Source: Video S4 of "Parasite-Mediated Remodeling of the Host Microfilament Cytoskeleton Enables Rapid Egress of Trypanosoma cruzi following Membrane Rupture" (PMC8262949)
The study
The authors use live confocal imaging, actin staining and scanning electron microscopy to examine how T. cruzi, the parasite of Chagas' disease, leaves the mammalian cells it has multiplied in. Inside cells it occurs as proliferating amastigotes and motile trypomastigotes.

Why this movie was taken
It follows a Vero cell (African green monkey) infected with trypomastigotes, on a gridded dish so the same cell could later be fixed, stained for actin filaments and viewed by electron microscopy. Left: differential interference contrast (DIC). Right: CMFDA (green), a dye that enters cells, is cleaved by cytoplasmic esterases, and then becomes fluorescent and cannot cross an intact membrane; leakage or loss of green would report a membrane breach. No drug treatment is described. Scale bar 15 µm. The printed clock runs from 0 to about 42 min 52 s over 92 frames. A black band at the top of the last frame contains no image; the paper does not explain it.

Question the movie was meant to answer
What happens to the host cell, its CMFDA signal and the parasites over time late in infection?

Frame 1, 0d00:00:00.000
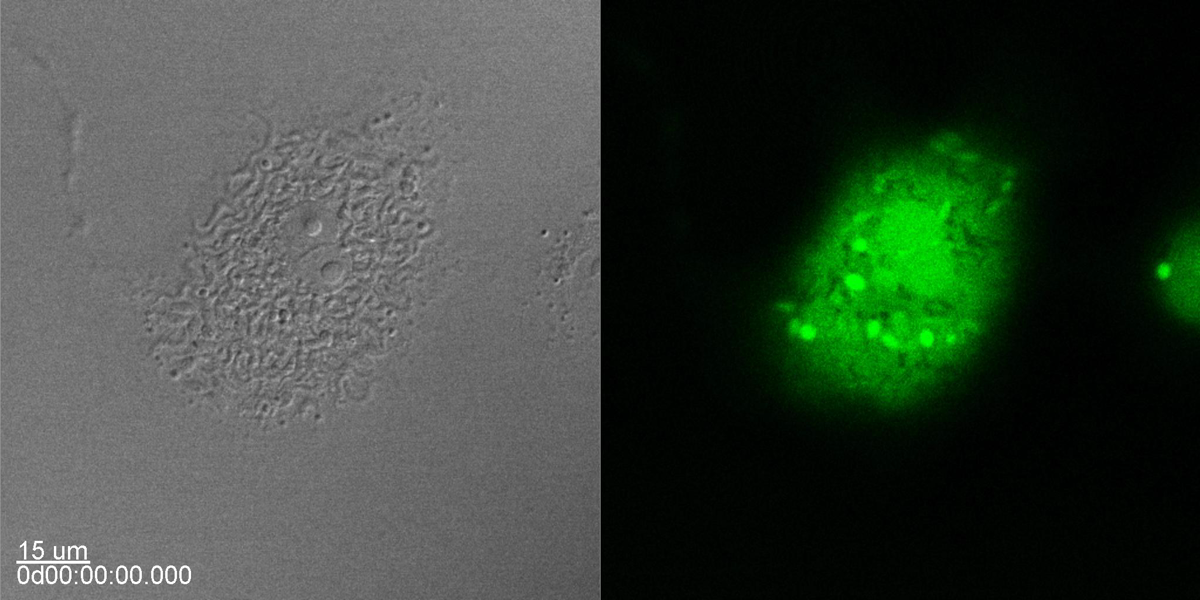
A Vero cell near the end of a *T. cruzi* infection is packed with parasites but still holds its cytosol. From other work, amastigotes divide free in the host cytosol for several days, then become slender, flagellated trypomastigotes that must cross the host plasma membrane and its underlying actin cortex to infect new cells. The experiment asks how they cross: by sudden lysis of the host, or through a more local or gradual breach. CMFDA tests this because its cleaved product stays inside only while the membrane is sealed.

Wavy, interlaced profiles crowd the cytoplasm in DIC, as expected of trypomastigotes, though a single frame cannot show whether they are swimming. They surround a clearer central area with two round, nucleolus-like bodies, so the host has one nucleus or two overlapping ones. CMFDA fills the cytoplasm and is stronger over this nuclear area, where parasites displace less of the dye-filled volume. It falls to background outside the cell, so no large breach is evident, although a small or slow leak could go unseen. Small dark gaps in the signal are probably parasites or vacuoles that take up less dye. The brightest bodies, about 3 µm across, could be rounded parasites with their own esterase activity or host vesicles; the short, elongated ones near the edge are more likely parasites.

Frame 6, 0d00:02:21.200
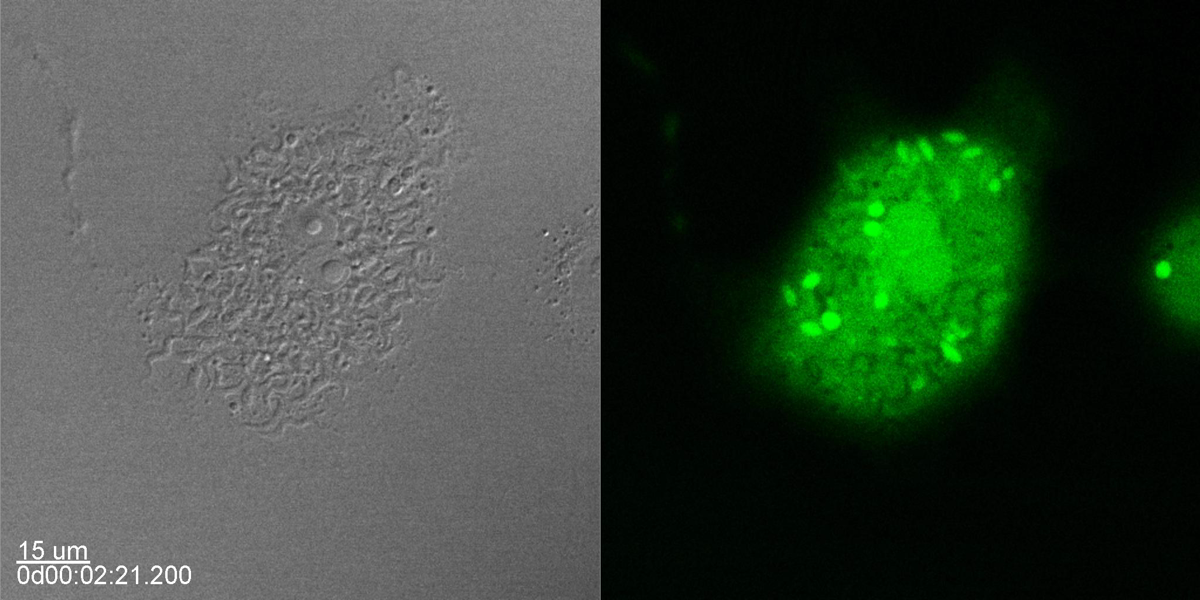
The host membrane still holds CMFDA while the parasites move vigorously behind it. The interlaced profiles rearrange throughout the cytoplasm between images about 28 s apart, yet both nucleolus-like bodies stay almost in place. That contrast argues against drift of the whole cell and fits trypomastigotes swimming by flagellar beating, although this sampling is too slow to resolve the beats. Their movement probably also stirs the host cytosol.

The brightest bodies change position and grouping too. Several are now spindle-shaped, which makes parasites more likely than host vesicles; the round ones could be spindles seen end-on. They may swim or be carried by their neighbours, and individuals cannot be followed securely.

Parasite-like profiles come and go in a thin lobe at one end of the host, where faint CMFDA suggests continuous cytoplasm. No parasite can be seen clearly leaving. Cytoplasmic CMFDA shows no sustained loss, so two minutes of movement against the cell's boundary has caused no large breach.

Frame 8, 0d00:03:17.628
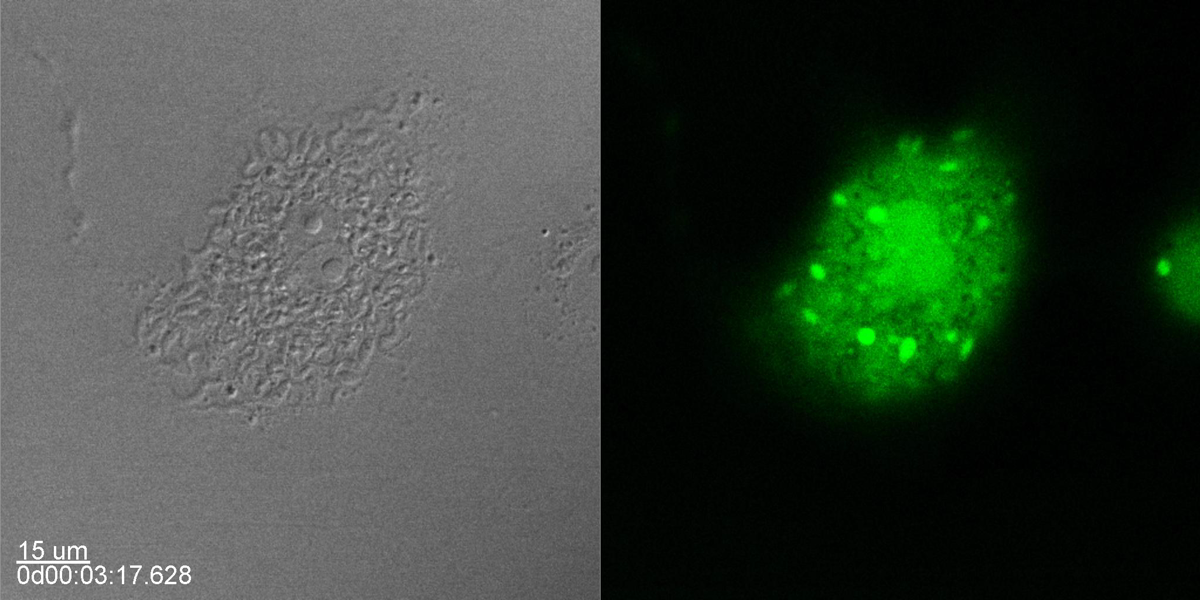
The parasites keep churning through the host cytoplasm and now reach into its thin margins, but the host still retains its CMFDA. At 2:49 a tangle of profiles bulges into the lobe at the lower-left end of the cell, and by 3:17 curved profiles fill that lobe. Others line the upper-left edge, which looks scalloped. Swimming trypomastigotes are probably being turned back by, or pushing against, the plasma membrane and cortex; actin is not labelled here, so the state of the cortex is unknown.

The bright spindles regroup again within half a minute, while the nucleolus-like bodies stay in place. A few faint spindles sit at the very edge, but none is seen separating from the host.

CMFDA remains strong over the nuclear area. It looks weaker in the thin margins, but the neighbouring cell's signal has contracted slightly too, so a small focus shift explains this better than leakage through a breach.

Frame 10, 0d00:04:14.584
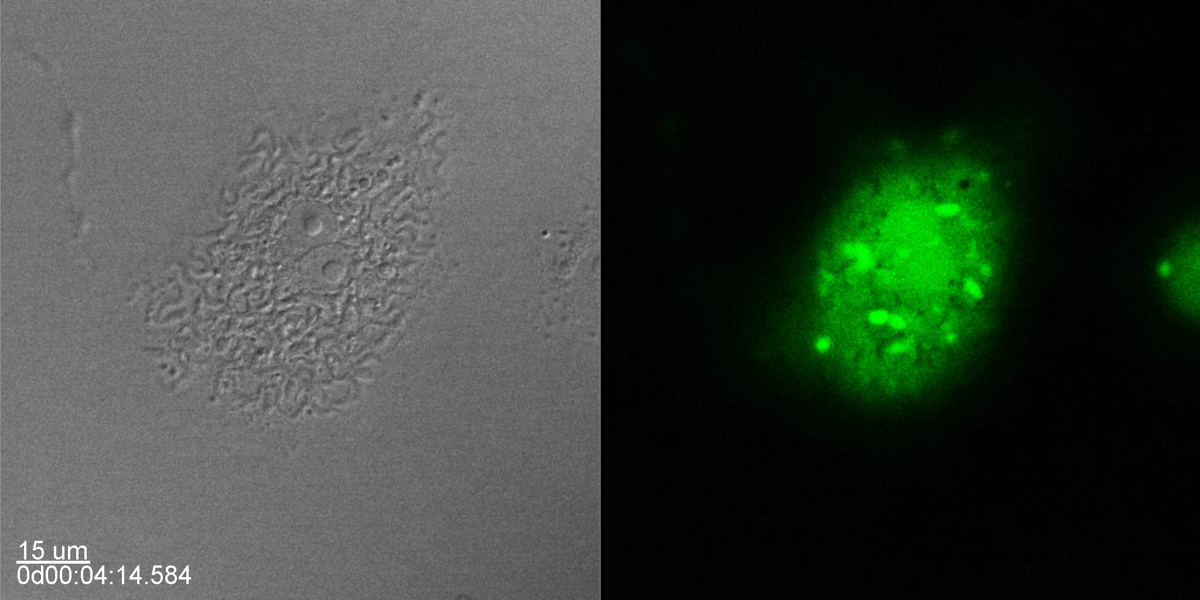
The host membrane is still holding CMFDA while trypomastigotes keep testing the thin edges of the cell. At 3:46 a single hooked profile, the size and shape of a trypomastigote, lies beyond the main tangle in the thin upper-right extension; by 4:14 it is gone from there, and wavy profiles line that side of the cell. Faint CMFDA, about three times the level in the medium, reaches across the place where the hook lay. So the parasite was probably still inside a thin sheet of host cytoplasm and turned back, although one lying just above or below that sheet would look the same. I would not call this an exit.

The bright spindles regroup again, but cytoplasmic CMFDA stays strong, so any opening would have to be small, brief or quickly sealed. One sharp dark hole in the dye matches a round body in DIC, probably a vacuole or droplet that excludes the dye.

Separate outlines are now visible around the nucleolus-like bodies, and the bright central area is two-lobed, favouring two adjacent nuclei over one.

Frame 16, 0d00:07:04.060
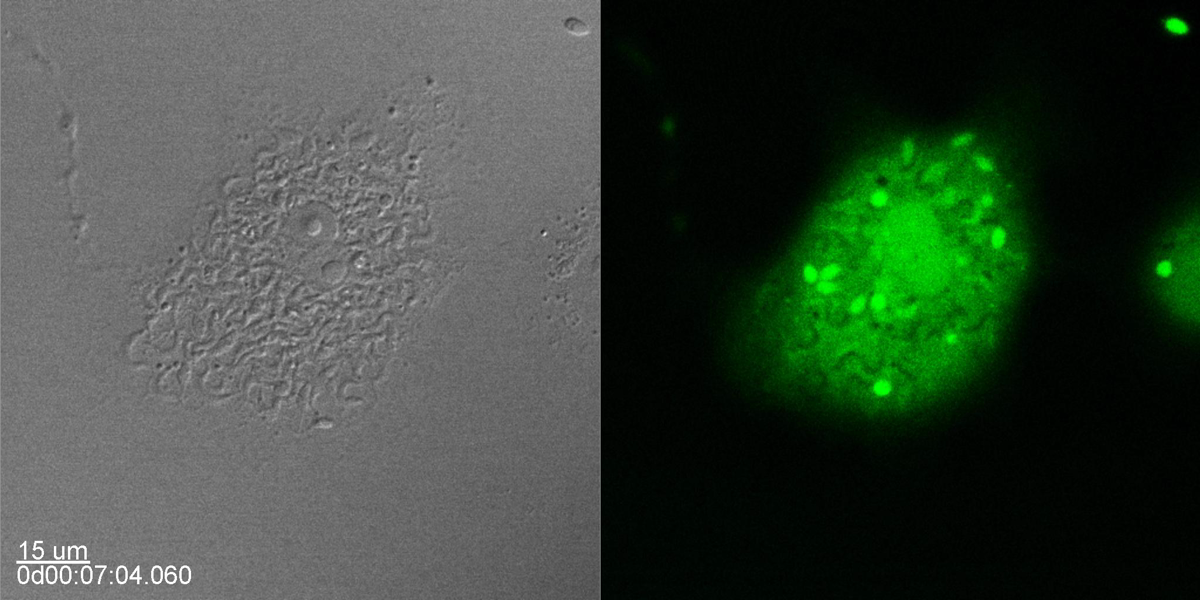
The host membrane still holds CMFDA, and the dye now separates two kinds of body inside. By 6:35, dark sinuous tracks run through the bright cytoplasm, matching the wavy DIC profiles, so most trypomastigotes probably exclude the host's cleaved dye or hold less of it than the surrounding cytosol. The bright ovals, about 3 by 5 µm, are a minority: perhaps amastigotes or transitional forms that trapped dye themselves, and more likely stirred about by their neighbours than swimming, though their identity remains unproven.

Parasites keep pushing at the edge. A hooked profile juts from the left margin at 5:11, where faint CMFDA is drawn out to the same point, and others from the upper margin at 5:39. Each is gone an image later, which favours deflection within host cytoplasm over escape. The bright oval outside the cell entered from beyond the field around 6:07, and the body now touching the lower edge drifted in from outside, so neither is an exit from this host.

CMFDA looks broader at the margins, but the neighbour's does too, suggesting a focal change rather than cell spreading.

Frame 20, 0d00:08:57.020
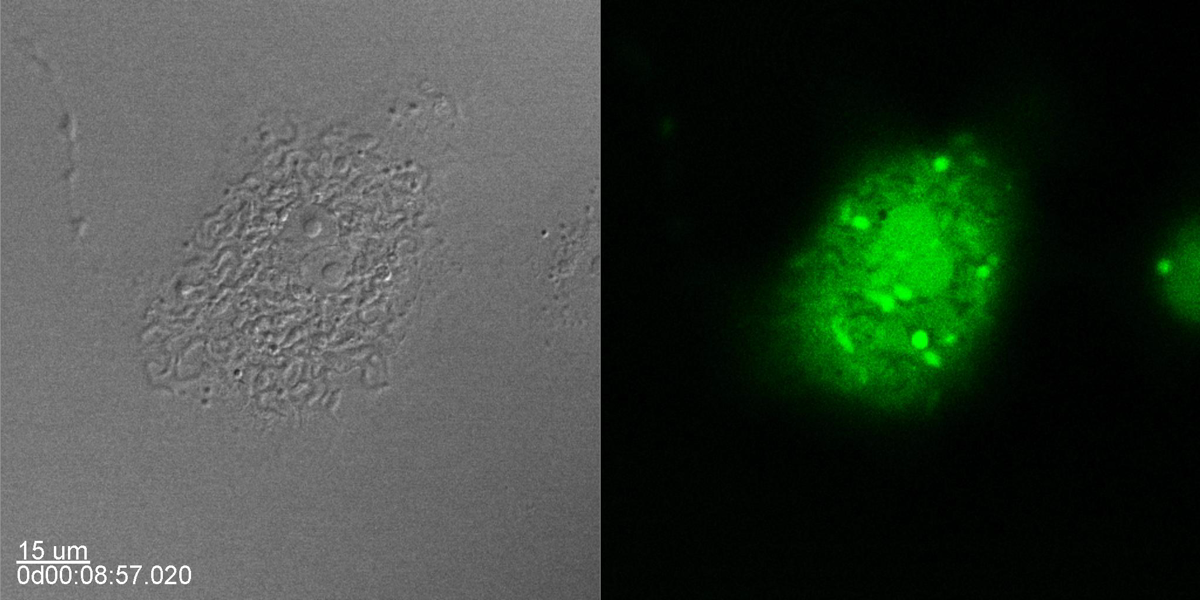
The host still contains its parasites and retains CMFDA, but some parasites now linger at one end. In the thin upper-right extension, curved or looped profiles appear at 8:00, 8:28 and 8:57, changing shape each time. This suggests trypomastigotes flexing within a narrow pocket, or several visiting in turn. Faint CMFDA, about three times the level in the medium, covers the pocket at 8:28 and 8:57, so these parasites probably still lie in host cytoplasm; at 8:00 it is too faint to judge.

Movement inside is uneven. Most bright ovals regroup between images, and some look stretched and tapered, about 7–8 µm long, by 8:28–8:57, which fits flexible parasites better than rigid vesicles, though end-to-end pairs are possible. A few near the upper margin barely move from about 7:32, perhaps wedged where the cell thins. One small bright spot near the lower right stays fixed throughout, so not every bright body is being stirred; it could be an anchored host vesicle.

The dye's slightly smaller outline is matched in the neighbour, so it does not indicate leakage. The stray oval and the lower-edge body, both from outside, have gone.

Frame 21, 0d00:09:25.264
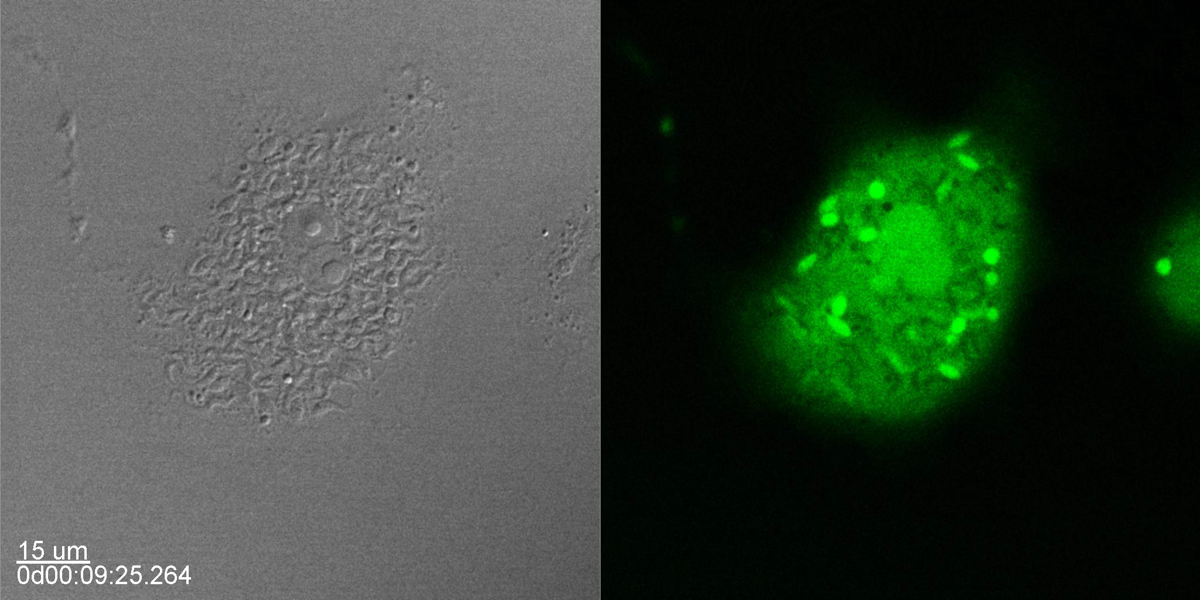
The host still holds its CMFDA and its parasites. About twice as many bright ovals are now visible, but the parasites have not multiplied in 28 seconds. The neighbour's dye outline broadens too, and fluorescence sharpens in the thin strand beyond the host, so the optical section has probably shifted to a level where more of these bodies lie. Many line the host's margins, suggesting that dye-retaining forms are common around the periphery rather than a few central stragglers. Their similar spindle shape supports parasites over vesicles.

The round bright body near the upper margin has moved off, but two tapered ones beside it stand where they were already faintly visible over the past two minutes. They have come into focus rather than arrived. The outermost has stayed within a few micrometres of its place since the first minute, so some bodies there do seem to be wedged or tethered, probably low in the cell. The looped profile in the upper-right extension is gone, leaving granules, and the lower-left hooks have also rearranged. A small granular body now lies outside the upper-left edge without obvious CMFDA; it may be drifting material, and no parasite was seen crossing there.

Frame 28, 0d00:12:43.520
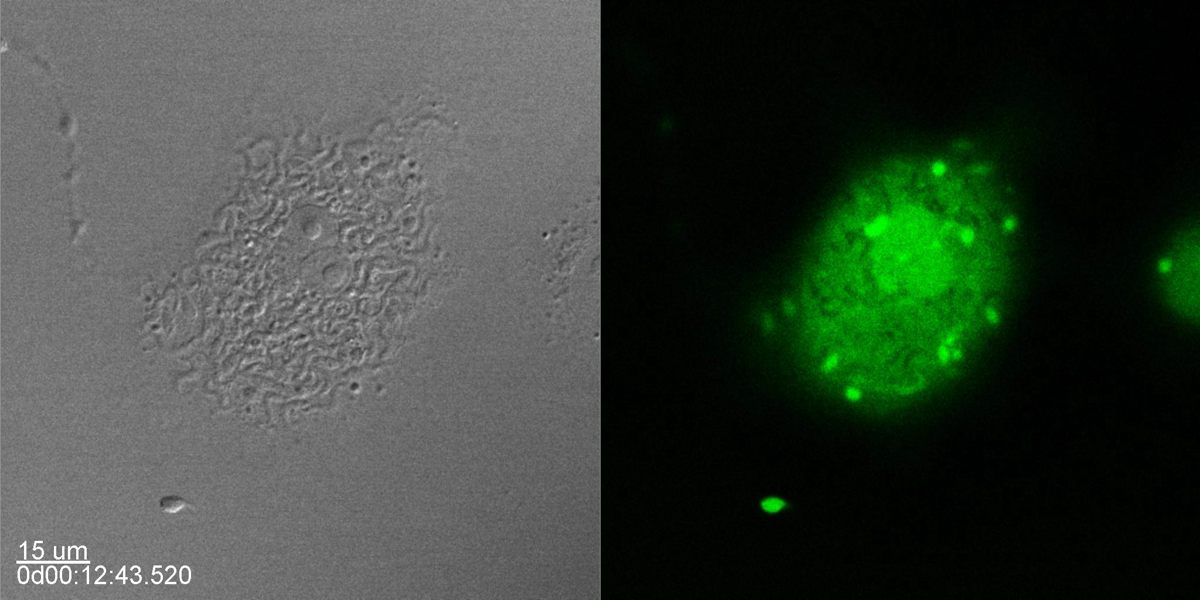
The host still keeps its CMFDA and its parasites, and trypomastigotes continue to fill and vacate its thin ends. At 10:22 wavy profiles extend far into the upper-right extension; by 12:43 long curved ones crowd the lower-left lobe, with two faint ovals nearby, but no exit is visible. Faint CMFDA also fills the outermost part of that lobe, so the parasites there are probably still in host cytoplasm. The dye's dimmer, smaller outline is again shared by the neighbour, pointing to focus rather than leakage.

The topmost spindle stays in place while most others regroup, and has now done so for about 12 minutes. Its brightness rises and falls with focus, not with movement. It is probably wedged or tethered near the base of the cell at the upper margin.

A free oval, about 6 µm long with a tapered tip, now lies well below the host. It was nearer the field's lower edge at 12:15, so it probably drifted in. Its bright CMFDA shows that a similar-sized body can hold the dye without a host around it, which supports the internal ovals being parasites, perhaps amastigote-like or transitional.

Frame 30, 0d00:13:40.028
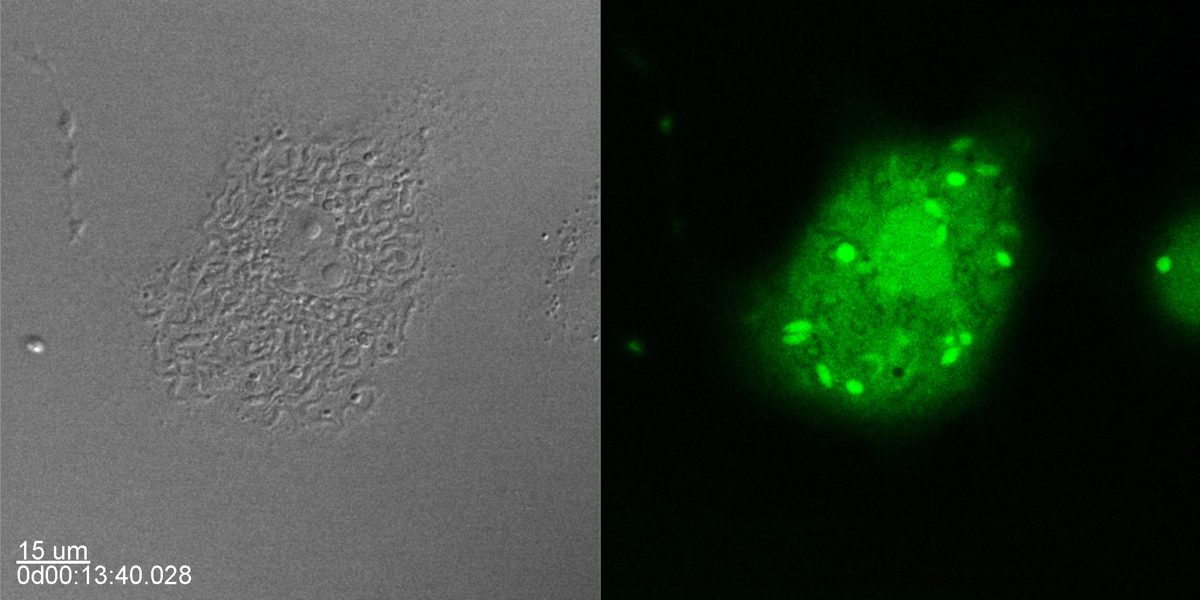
The free parasite below the host is probably flagellated and swimming, while the host still holds its CMFDA. By 13:11 it has turned and extends a thin, curved process that contains some dye, consistent with a flagellum. A smaller, out-of-focus body left of the host at 13:40 is probably the same parasite. If so, it covered about 13 µm and then 30 µm between successive images, though flow could contribute. The long process makes my "amastigote-like" reading less likely; a transitional form or a broad or damaged trypomastigote fits better.

Inside, two dye-bright ovals lie side by side near the left margin at 13:40. Separate ovals were already there at 13:11, so they probably came together rather than divided. The topmost faint spindle and the lower-right cluster barely shift while others regroup, supporting local wedging or tethering. The upper-right extension now shows mostly granules. Dye signal sharpens in the outside strand too, so the host's broader outline again suggests focus, not leakage.

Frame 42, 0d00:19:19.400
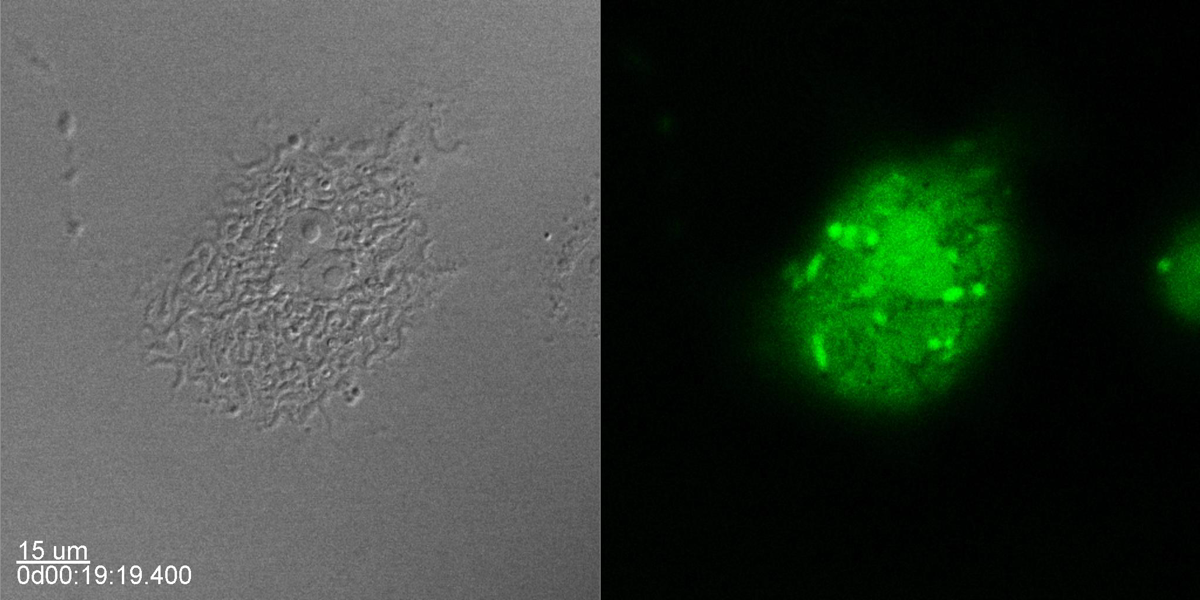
The trypomastigotes are pressing out along more of the host's edge, but the membrane still holds CMFDA. Wavy profiles run far along the upper-right extension at 16:29, and a rounded knob caps it at 17:26. A pointed projection stands out on the right margin at 17:26, and at 18:22 CMFDA tapers into a point there. A thin, straight process has run from this corner toward the neighbour since early on, so the point is probably a host adhesion or retraction fibre coming into focus rather than a spike newly pushed out by parasites. By 19:19 curved profiles fringe much of the margin, with a hook beyond the extension, though a lower focal plane may simply reveal more of them. No crossing is visible.

The free bodies near the left strand at 16:29 and 18:22 are of unknown origin, so I would not count them as exits. The body above the main tangle at 18:22 overlies a corner of the host that holds faint CMFDA, so it may still be inside a thin sheet of cytoplasm.

Dye-bright ovals gather along the left margin from 14:36 to 18:22 and then disperse, while the topmost spindle and lower-right cluster persist, strengthening the case for tethering or wedging. The host's dimmer dye at 19:19 is matched by the neighbour and strand, so it does not indicate leakage.

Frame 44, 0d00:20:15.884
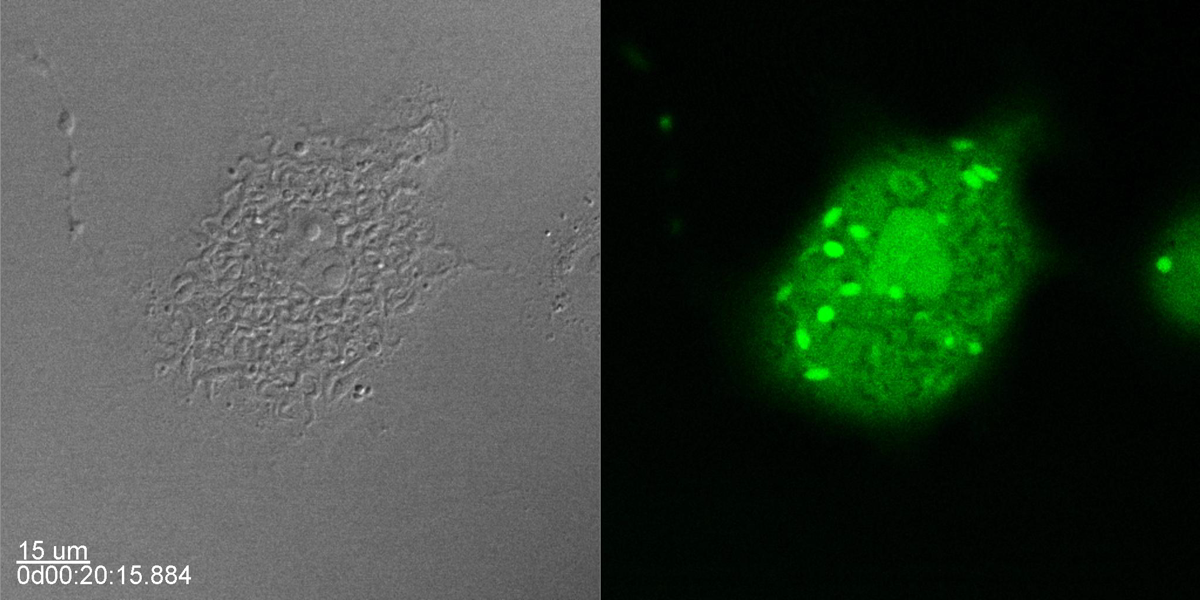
The host membrane still contains CMFDA while trypomastigotes bend and turn against it. The hook beyond the upper-right extension at 19:19 is gone by 19:47. At 20:15 a rounded loop occupies the tip, where faint CMFDA now overlaps it, so this parasite is probably turning inside a pocket of host cytoplasm.

The right-margin point keeps its place and continues as a thin, straight process, while neighbouring parasites keep moving. That is what a host retraction fibre or adhesion site would do, not a bulge held out by moving parasites.

A ring-like outline about 7 µm across appears in the dye above the nuclei, probably a coiled trypomastigote, although a vacuole is possible. Two dye-bright spindles now lie side by side near the upper right; half a minute is too short to infer division. The topmost spindle and lower-right bodies remain nearly fixed. Stronger host dye is again matched by the outside strand, indicating focus.

